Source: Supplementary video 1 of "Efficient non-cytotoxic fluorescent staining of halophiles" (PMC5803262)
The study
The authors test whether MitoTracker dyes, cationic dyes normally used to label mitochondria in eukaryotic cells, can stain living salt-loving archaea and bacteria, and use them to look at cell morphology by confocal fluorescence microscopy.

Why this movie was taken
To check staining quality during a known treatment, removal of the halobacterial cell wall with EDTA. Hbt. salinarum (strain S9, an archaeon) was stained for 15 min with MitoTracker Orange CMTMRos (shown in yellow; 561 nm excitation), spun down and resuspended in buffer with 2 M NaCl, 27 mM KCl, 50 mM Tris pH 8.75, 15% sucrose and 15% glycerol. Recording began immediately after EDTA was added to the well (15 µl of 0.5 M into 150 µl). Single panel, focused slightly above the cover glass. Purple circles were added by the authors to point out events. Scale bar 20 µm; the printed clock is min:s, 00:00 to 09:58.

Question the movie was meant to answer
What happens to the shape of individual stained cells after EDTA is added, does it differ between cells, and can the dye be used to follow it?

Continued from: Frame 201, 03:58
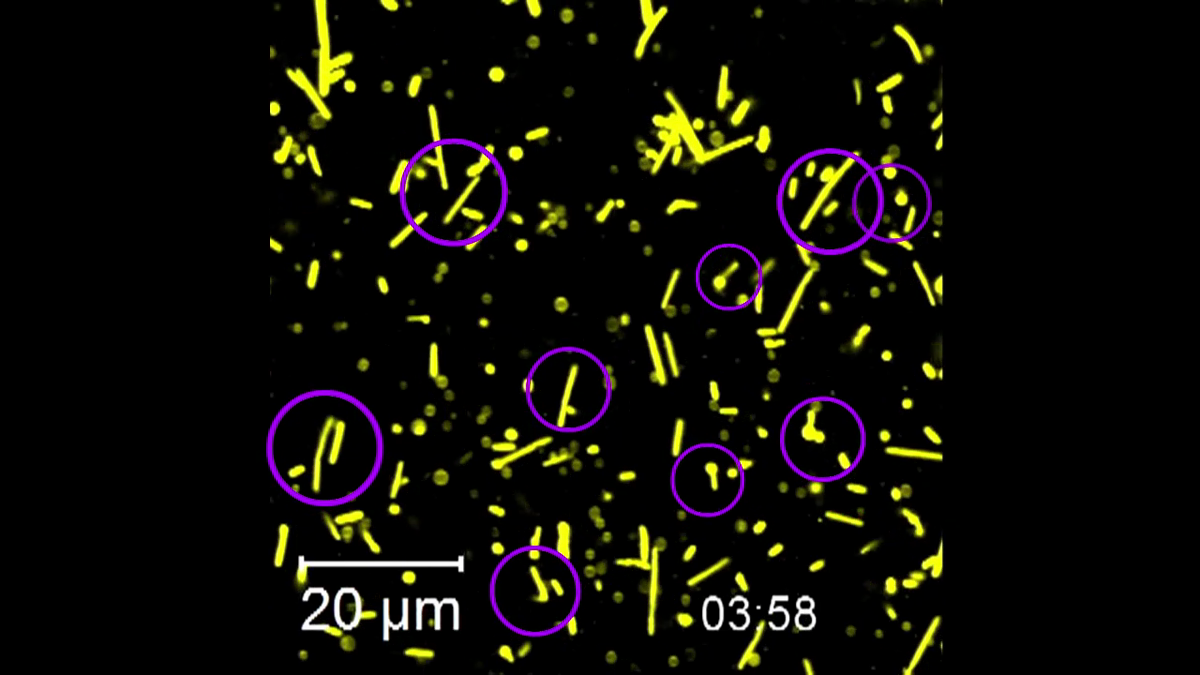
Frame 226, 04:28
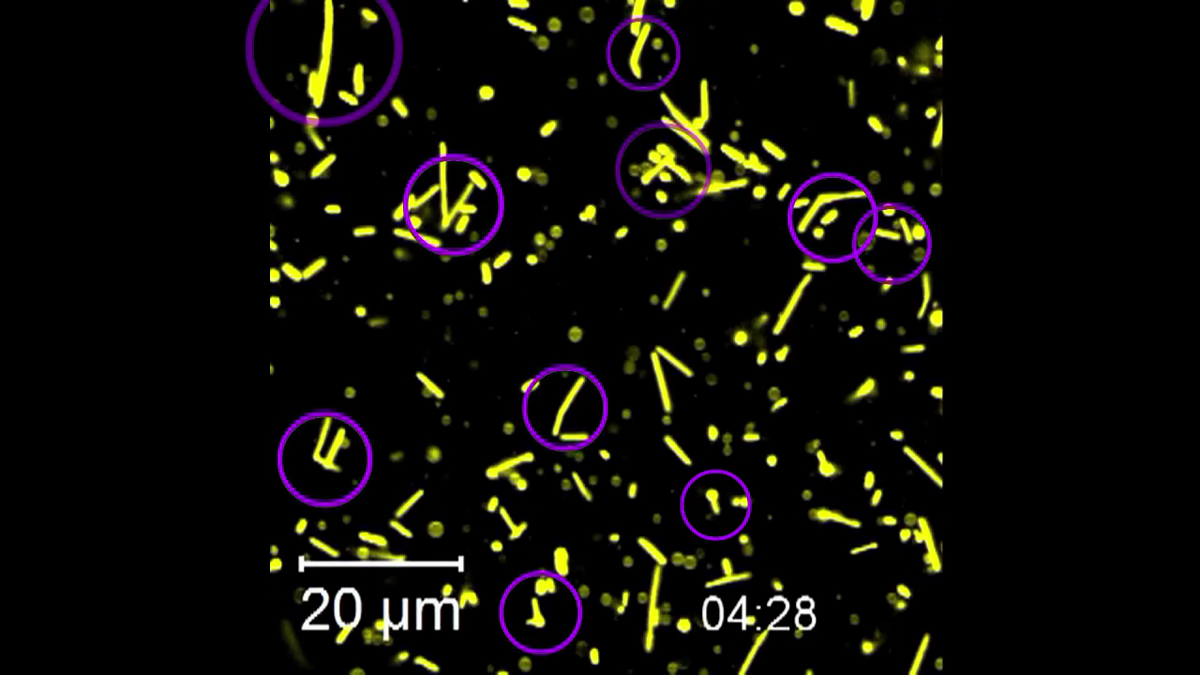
The longest isolated rod's S-layer now gives way after more than four minutes, so long resistance was delay rather than immunity to EDTA. The rod is straight until about 04:12, curves by 04:18 and is kinked near mid-length by 04:28. It measured about 11–11.5 µm while still straight, and its two arms now add up to about 10 µm. The bend is therefore the first large change, but slight shortening may begin with it or before it; tilt could account for part of the difference. The wall probably loses stiffness at one site and the membrane then starts to draw the cell in.

The far-left rod goes further, folding by about 04:08 and ending as an arm of nearly 5 µm with a short foot, though an adjoining rod blurs the outline. The rod near the scale bar closes its V until, at about 04:22–04:25, the vertex swells; both arms then shorten into that swelling, leaving a wide-based body of about 3 µm. A newly circled upper rod hooks at one end, and the central rod is slightly bent, perhaps an early sign.

Not every V is failure: the pair of central rods and the upper-left pair were separate cells before touching. The earlier kinked rod blurs at 04:04, and the round body that sharpens nearby by 04:20 may be that cell rounded up, but the gap in focus leaves this uncertain.

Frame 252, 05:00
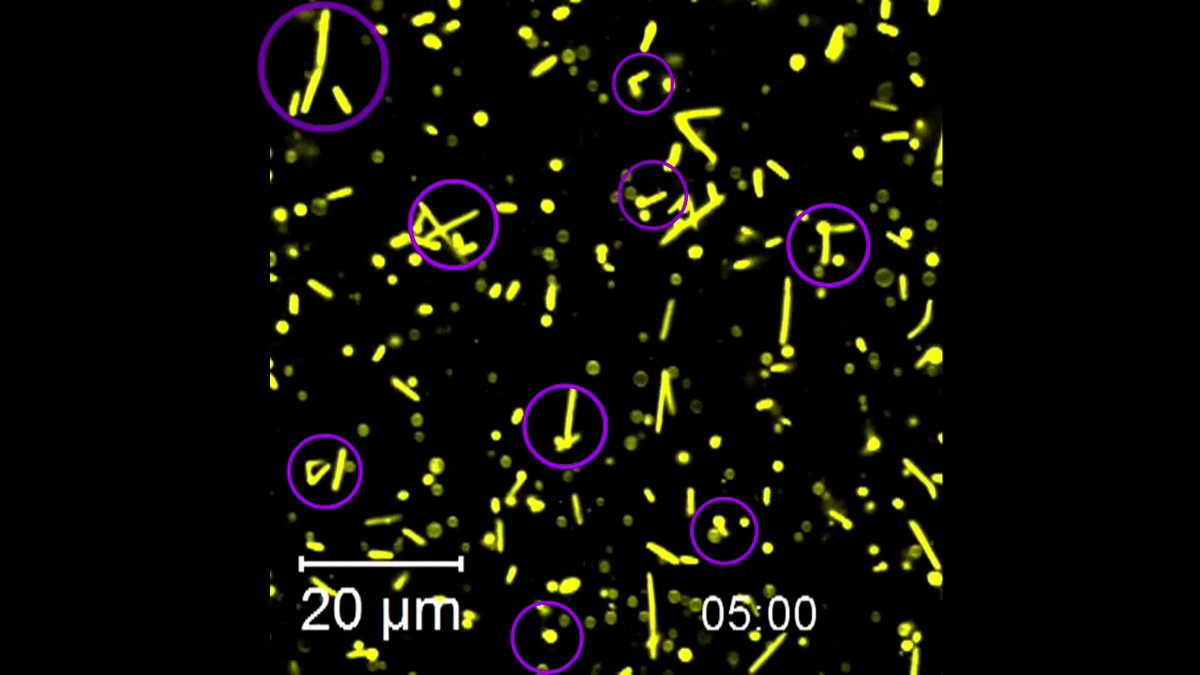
The longest rod now shows where the membrane escapes: a ball forms at the kink itself, in mid-cell. Its bend tightens to nearly a right angle by about 04:38, the vertex swells from about 04:44, and by 05:00 a sphere about 1.5 µm wide sits between two straight arms totalling roughly 8–9 µm. The S-layer has probably opened at that site, so membrane and cytoplasm are drawn into the bulge from both arms, which still hold their lattice. A neighbour lodged there could look similar, but the ball grows in place and turns with the cell. This suggests that terminal balls form when the kink lies near a pole.

The rod near the scale bar completes the path, rounding up about 75 s after it bent. The far-left cell parts from its neighbour and folds at a second site into a small triangle, so one wall can fail at several points. The upper hooked cell shortens to a stubby V, and the large upper-left rod begins to bend. The central rod looks straight again, so its earlier bend was not a reliable sign. Several other long rods remain straight.

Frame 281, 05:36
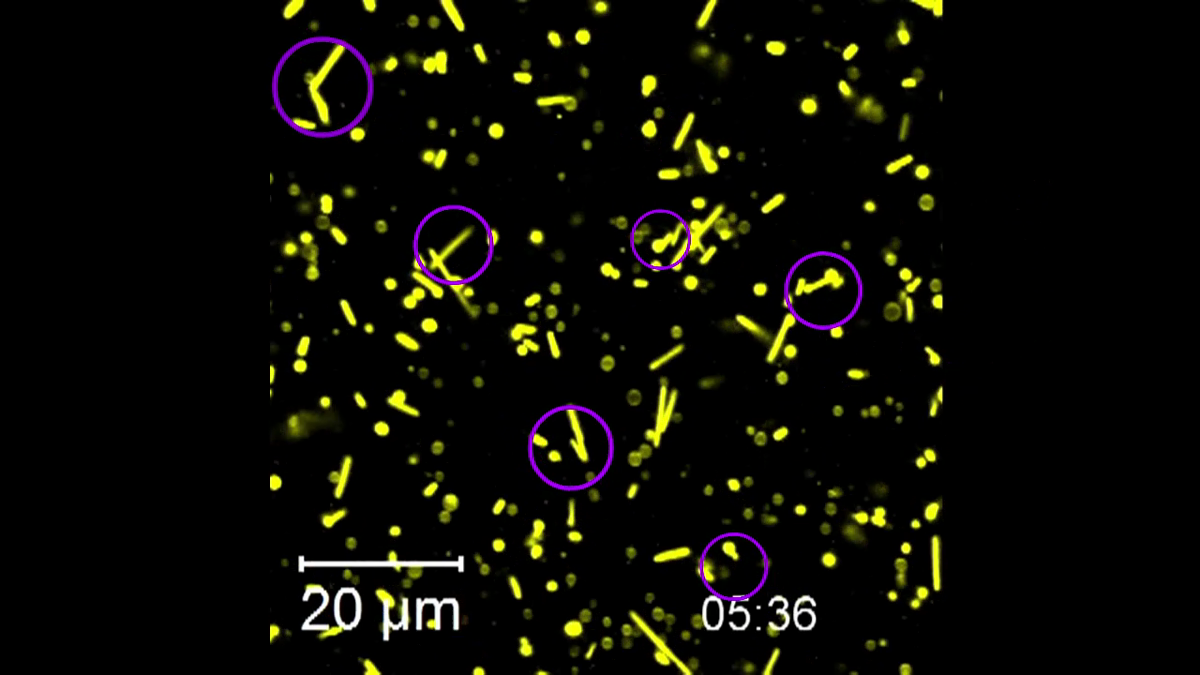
The longest cell now shows how a mid-cell bulge resolves: one arm is taken up before the other. The side arm shrinks to a stub by about 05:18, leaving a ball on a shaft of roughly 4–5 µm in all. Membrane tension probably draws both arms toward the open site, while the lattice holds longer on one side. Tilt may exaggerate the loss, but the ball persists.

A nearby rod, straight at about 8 µm, curves by 05:18, hooks at one pole by 05:22 and is a knobbed shaft near 5.5 µm by 05:36, so in this cell the first collapse takes only about 20 s after minutes of delay. The upper hooked cell rounds up by about 05:17, some 45 s after it hooked, and older ball-and-shaft cells keep shortening. The far-left triangle, hidden against its neighbour for a few seconds, reappears by 05:29 as a ball on a short arm, about 3 µm in all. A wall that folded at two sites thus also ends by feeding one ball.

The large upper-left rod buckles sharply by 05:26–05:30 with its arms still about 10 µm in total, though a brief gap at the bend suggests two cells end to end. The central rod looks hooked at 05:31–05:34, but a short neighbour has been pivoting about that tip and lies against a straight shaft again by 05:36, so contact is the likelier reading.

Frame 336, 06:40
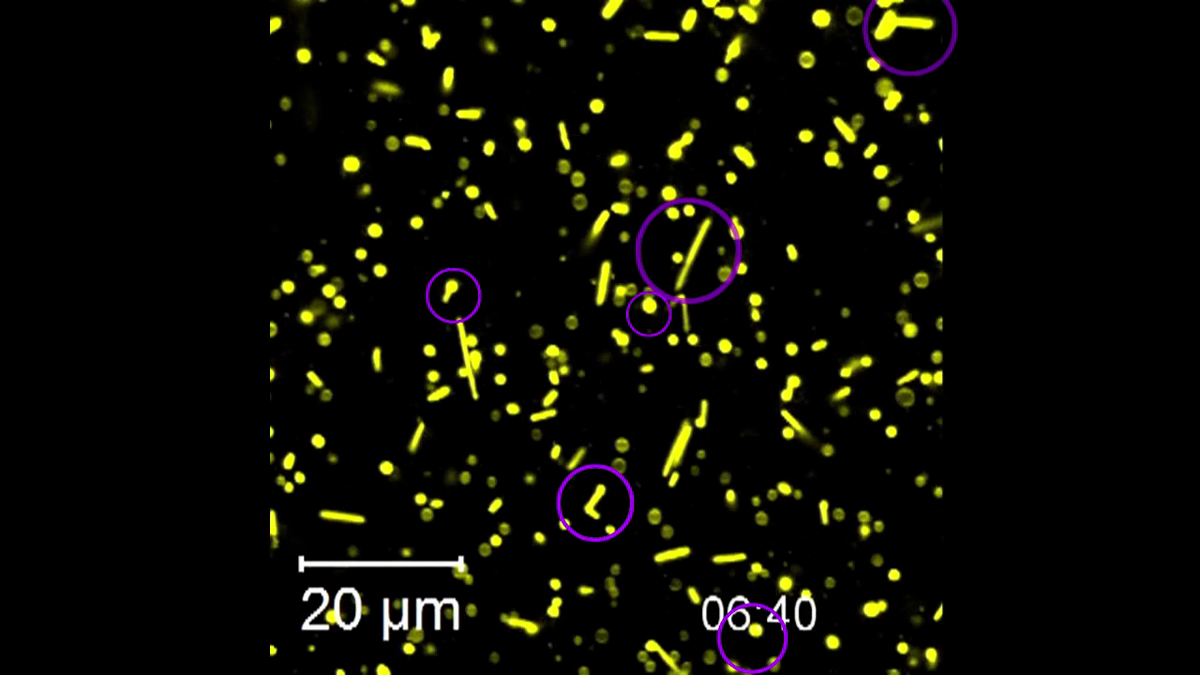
Collapse now sweeps through the population. Between about 05:30 and 06:40 the bright round cells in view rise from roughly 45 to 65, against fewer than 20 during the first three minutes, while the dim round bodies stay near 30. The new spheres therefore come from well-stained rods, whose walls mostly give way in a common window but not together.

The large upper-left rod still has bent arms totalling about 10 µm at 05:46; it folds one arm into a short foot by 05:56 and is a compact, two-lobed body near 2.5 µm by 06:20, though its long arm blurs at 06:13 and tilt may exaggerate the loss. Its staying together argues against my earlier suggestion of two cells end to end. A rod of about 6 µm folds by 06:08 and is a ball on a stub by 06:30, while the neighbour touching its end stays straight at nearly 10 µm. Both share the same EDTA, so the delay probably reflects each cell's own lattice, such as existing defects or how firmly it holds Mg2+.

The pace after failure also differs. Two older ball-and-shaft cells become fully round only now, one of them more than four minutes after its end first swelled. The longest cell persists as a dumbbell of about 3–4 µm; its middle fades and returns between two sharp ends, so it probably bows out of focus or narrows. The central rod truly bends from about 05:48 and is an L of roughly 4.5 µm once its neighbour leaves. A newly circled rod remains straight at about 9.5 µm.

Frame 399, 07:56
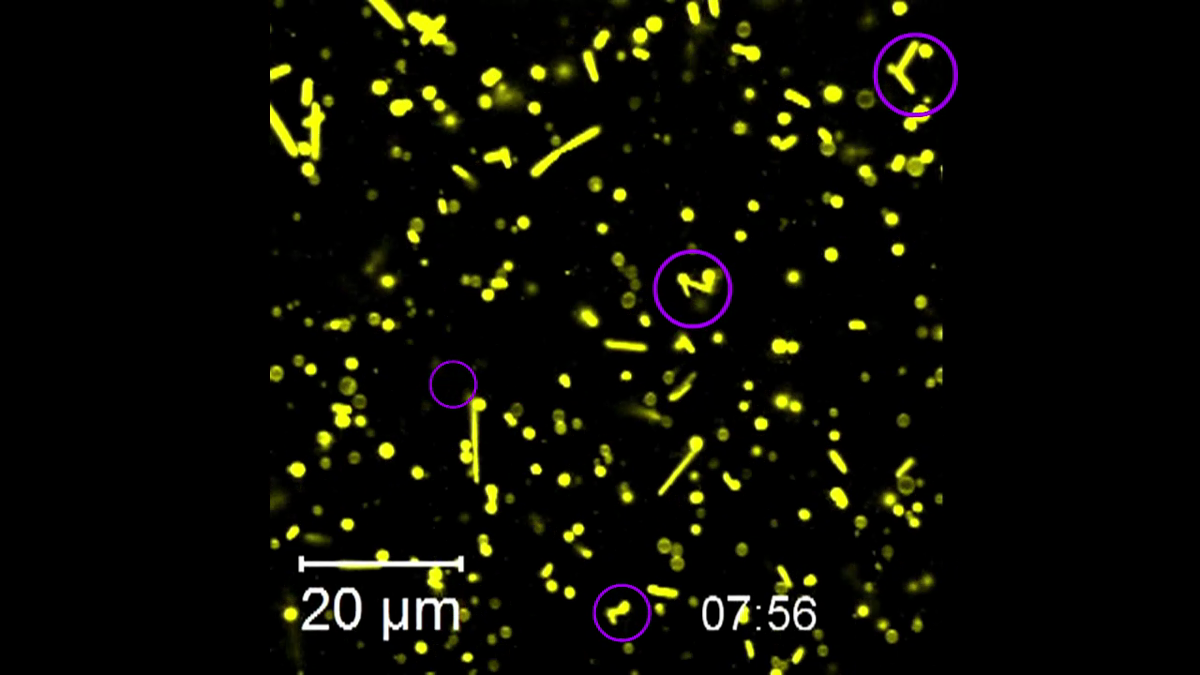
The isolated rod newly circled last time now fails after resisting EDTA for more than seven minutes, and it repeats the mid-cell route of the longest rod. It stays straight at about 9 µm to 07:18, bends slightly by 07:34, is bent sharply near mid-length by 07:41 and closes to an acute V by 07:52. The vertex then swells, and by 07:56 a ball just over 1 µm wide sits between two shortening arms. The S-layer has probably opened at that one site, so membrane and cytoplasm are drawn into the bulge. A round cell that has touched the rod since about 07:00 lies over the far arm and gives the outline its zigzag, so the shape is not evidence of a second failure site.

The lower L-shaped cell draws in its foot slowly, becoming a compact, lobed body near 2.5–3 µm. The left ball-on-stub rounds up by about 07:18, then leaves focus. Its long neighbour stays straight at about 10 µm.

Contact still misleads: another rod's apparent terminal ball is probably the already rounded cell seen beside its tip at 07:44. The upper-right V, with a nub at its vertex, may be a mid-cell failure, but crowding leaves touching cells possible. Across the field the rise in bright round cells has nearly stopped, at about 65–70, so most walls that yield readily have already done so.

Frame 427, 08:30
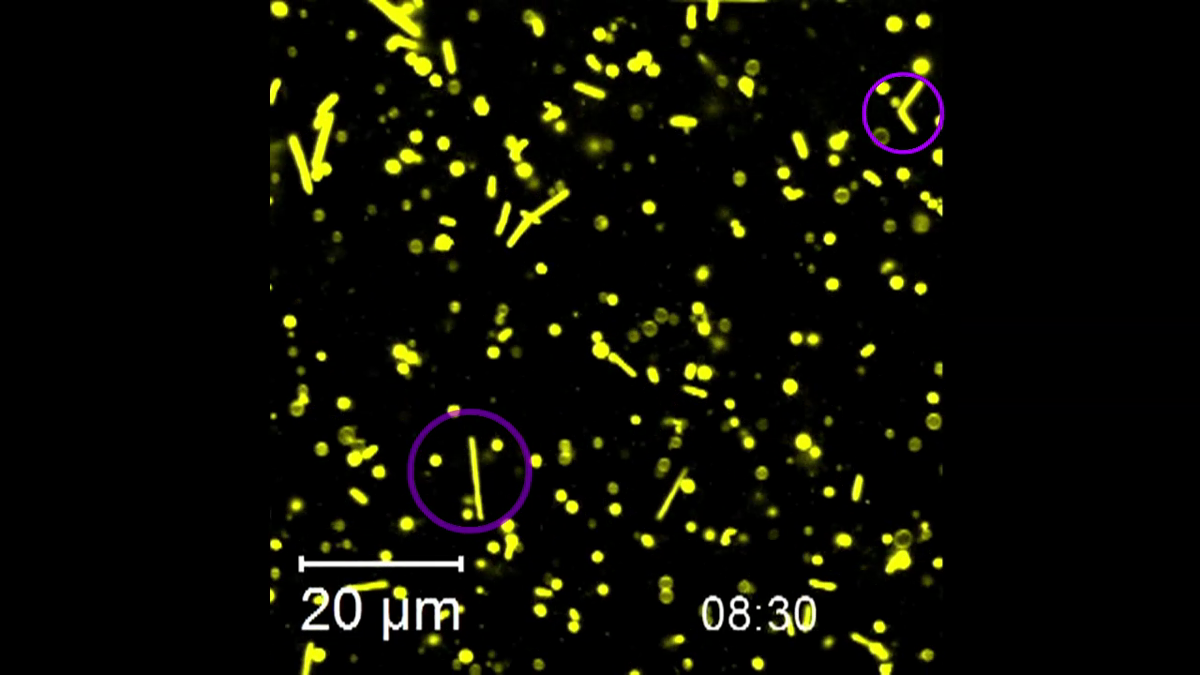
The late-failing rod goes on contracting about its vertex ball, while other cells still hold an intact lattice. The overlying round cell moves off by 07:59, leaving a ball with one arm reduced to a stub and the other about 3 µm long, and by 08:12 the cell is a ball with a short tail on one side and a blurred arm on the other. As in the longest rod, one arm is taken up first, as expected if membrane tension draws both toward one open site. The far end looks thick, but a dim round body lies against it. The second arm is out of focus by then, so tilt exaggerates the loss and full rounding is not seen. The lower lobed cell looks round at 08:02 but elongated again at 08:12, so it has not clearly become a sphere. The left rounded cell returns to focus still round, suggesting a stable end state.

Two long rods shed their apparent terminal balls, confirming contact for one and showing the same for the other. The left rod remains straight at about 10 µm after 8.5 min, so its S-layer still resists EDTA. The upper-right V keeps arms totalling 7–8 µm while its nub comes and goes, which weakens my suggestion of a mid-cell bulge; it may be a stalled kink or two cells joined end to end.

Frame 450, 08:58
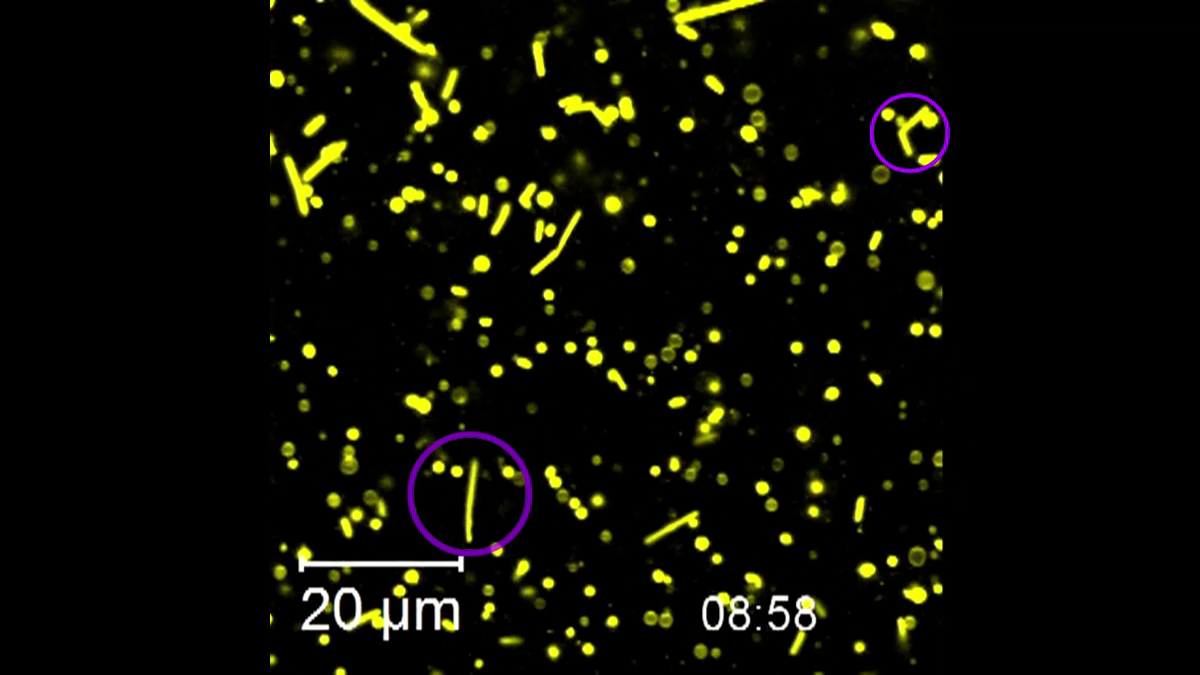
The remaining long rods show flexing rather than clear collapse near nine minutes. A rod in the upper centre, about 10 µm long, hinges at a visible narrow waist near mid-length. It is nearly straight at 08:34, bent by about 25° at 08:43, straighter again by 08:55 and bent once more by 09:00, with both arms keeping their length and with no neighbour pressing on it at several of these times. The S-layer may have softened at that site, but two cells joined at a division site would hinge in the same repeated, reversible way, and no bulge forms there.

At the upper left, a rod near 7 µm seems longer and hooked while a short cell lies across its end, then thick-ended as that cell slides along it, so contact explains its changing outline.

The long resistant rod keeps its 10 µm; it is straight to within about 3° until 08:54, and only a faint curve appears by 08:58, perhaps the start of softening. The right-hand V remains near 7 µm at a similar angle, supporting a stalled kink or joined cells. The upper zigzag forms as separate cells meet.

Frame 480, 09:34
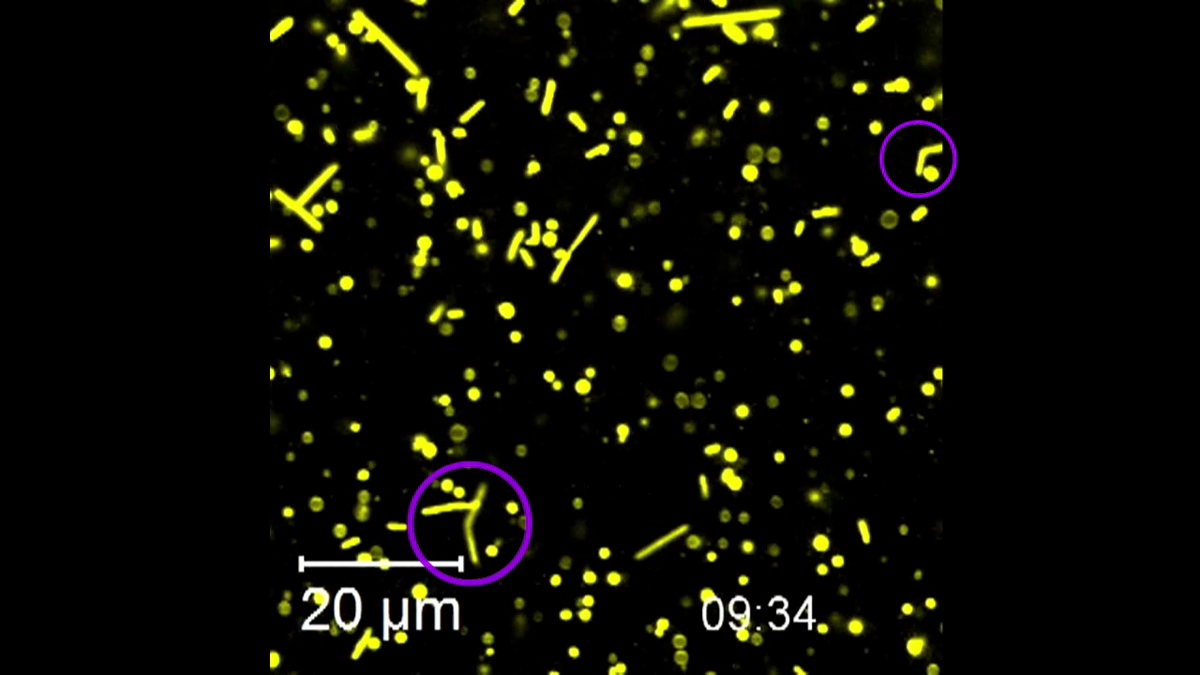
The most resistant rod's S-layer is now softening, about nine minutes after EDTA. Its faint curve becomes a definite bend near mid-length by about 09:22 and is roughly 30° by 09:28–09:34, while its two arms still total about 10 µm. This supports my earlier suspicion of softening and repeats the order seen in other cells: the lattice probably yields at one site before the membrane draws the arms in. A 7 µm neighbour reaches the upper arm from about 09:06 and might push on it, but a stiff wall should pivot as a whole.

The hinged upper-central rod flexes through nearly straight several times and keeps nearly 10 µm, with a narrow waist where it bends. Two cells joined at a division site now seems at least as likely as wall failure. At the upper left, the short cell has left and an even rod near 7 µm remains, its wall still intact. The right-hand V keeps its shape until it meets the field edge.

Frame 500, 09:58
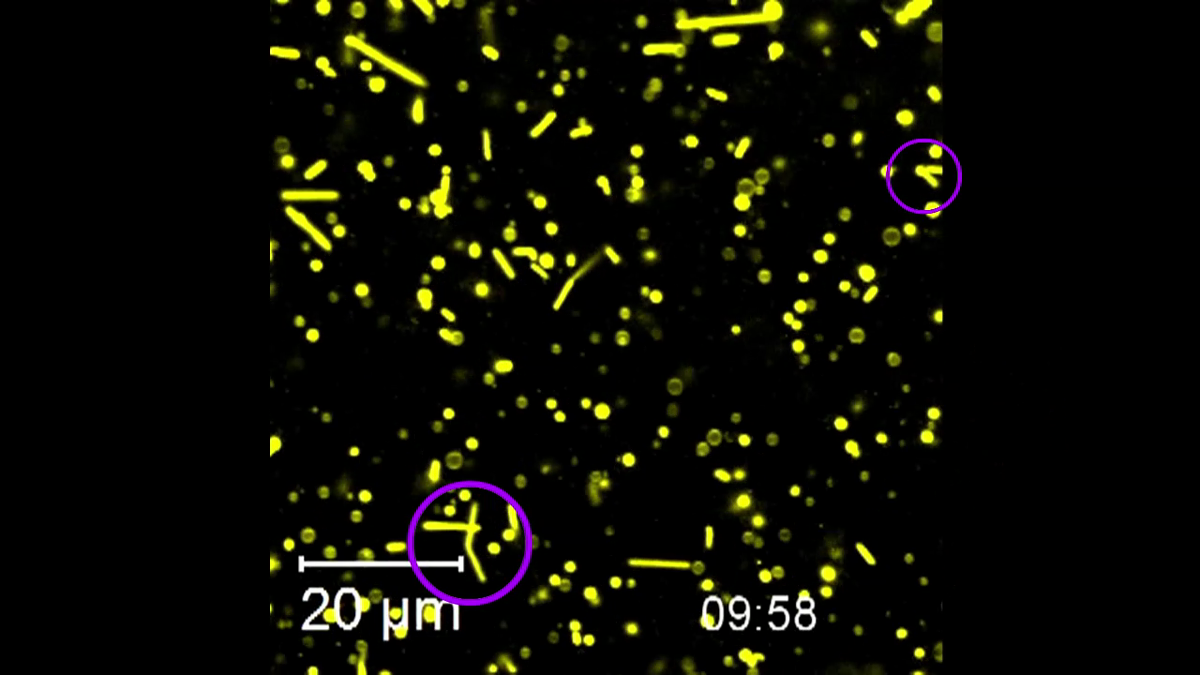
Ten minutes into EDTA, the most resistant rod is caught between softening and collapse. Its bend stays near 30° while the two arms still total nearly 10 µm, so membrane tension has not yet drawn them in. The bend persists as the touching neighbour pivots, favouring a softened S-layer over a push, though contact never breaks.

The upper-central rod flexes again at its waist by about 20°, and one half tilts out of focus while the other stays sharp. Its halves move semi-independently, as two cells joined at a division site or a local wall failure would allow. The right-hand V closes from roughly a right angle to an acute one by 09:58, so "stalled" was too strong, although rolling or the field edge could exaggerate this.

Bright round cells now number about 70 in the field, little changed over the last three minutes, and about a dozen rods longer than 4 µm remain, several of 7–12 µm still straight. Wall failure has therefore slowed with a resistant minority left, rather than run to completion. The retained dye has let individual collapses be followed, but does not show that rounded cells remain energized.

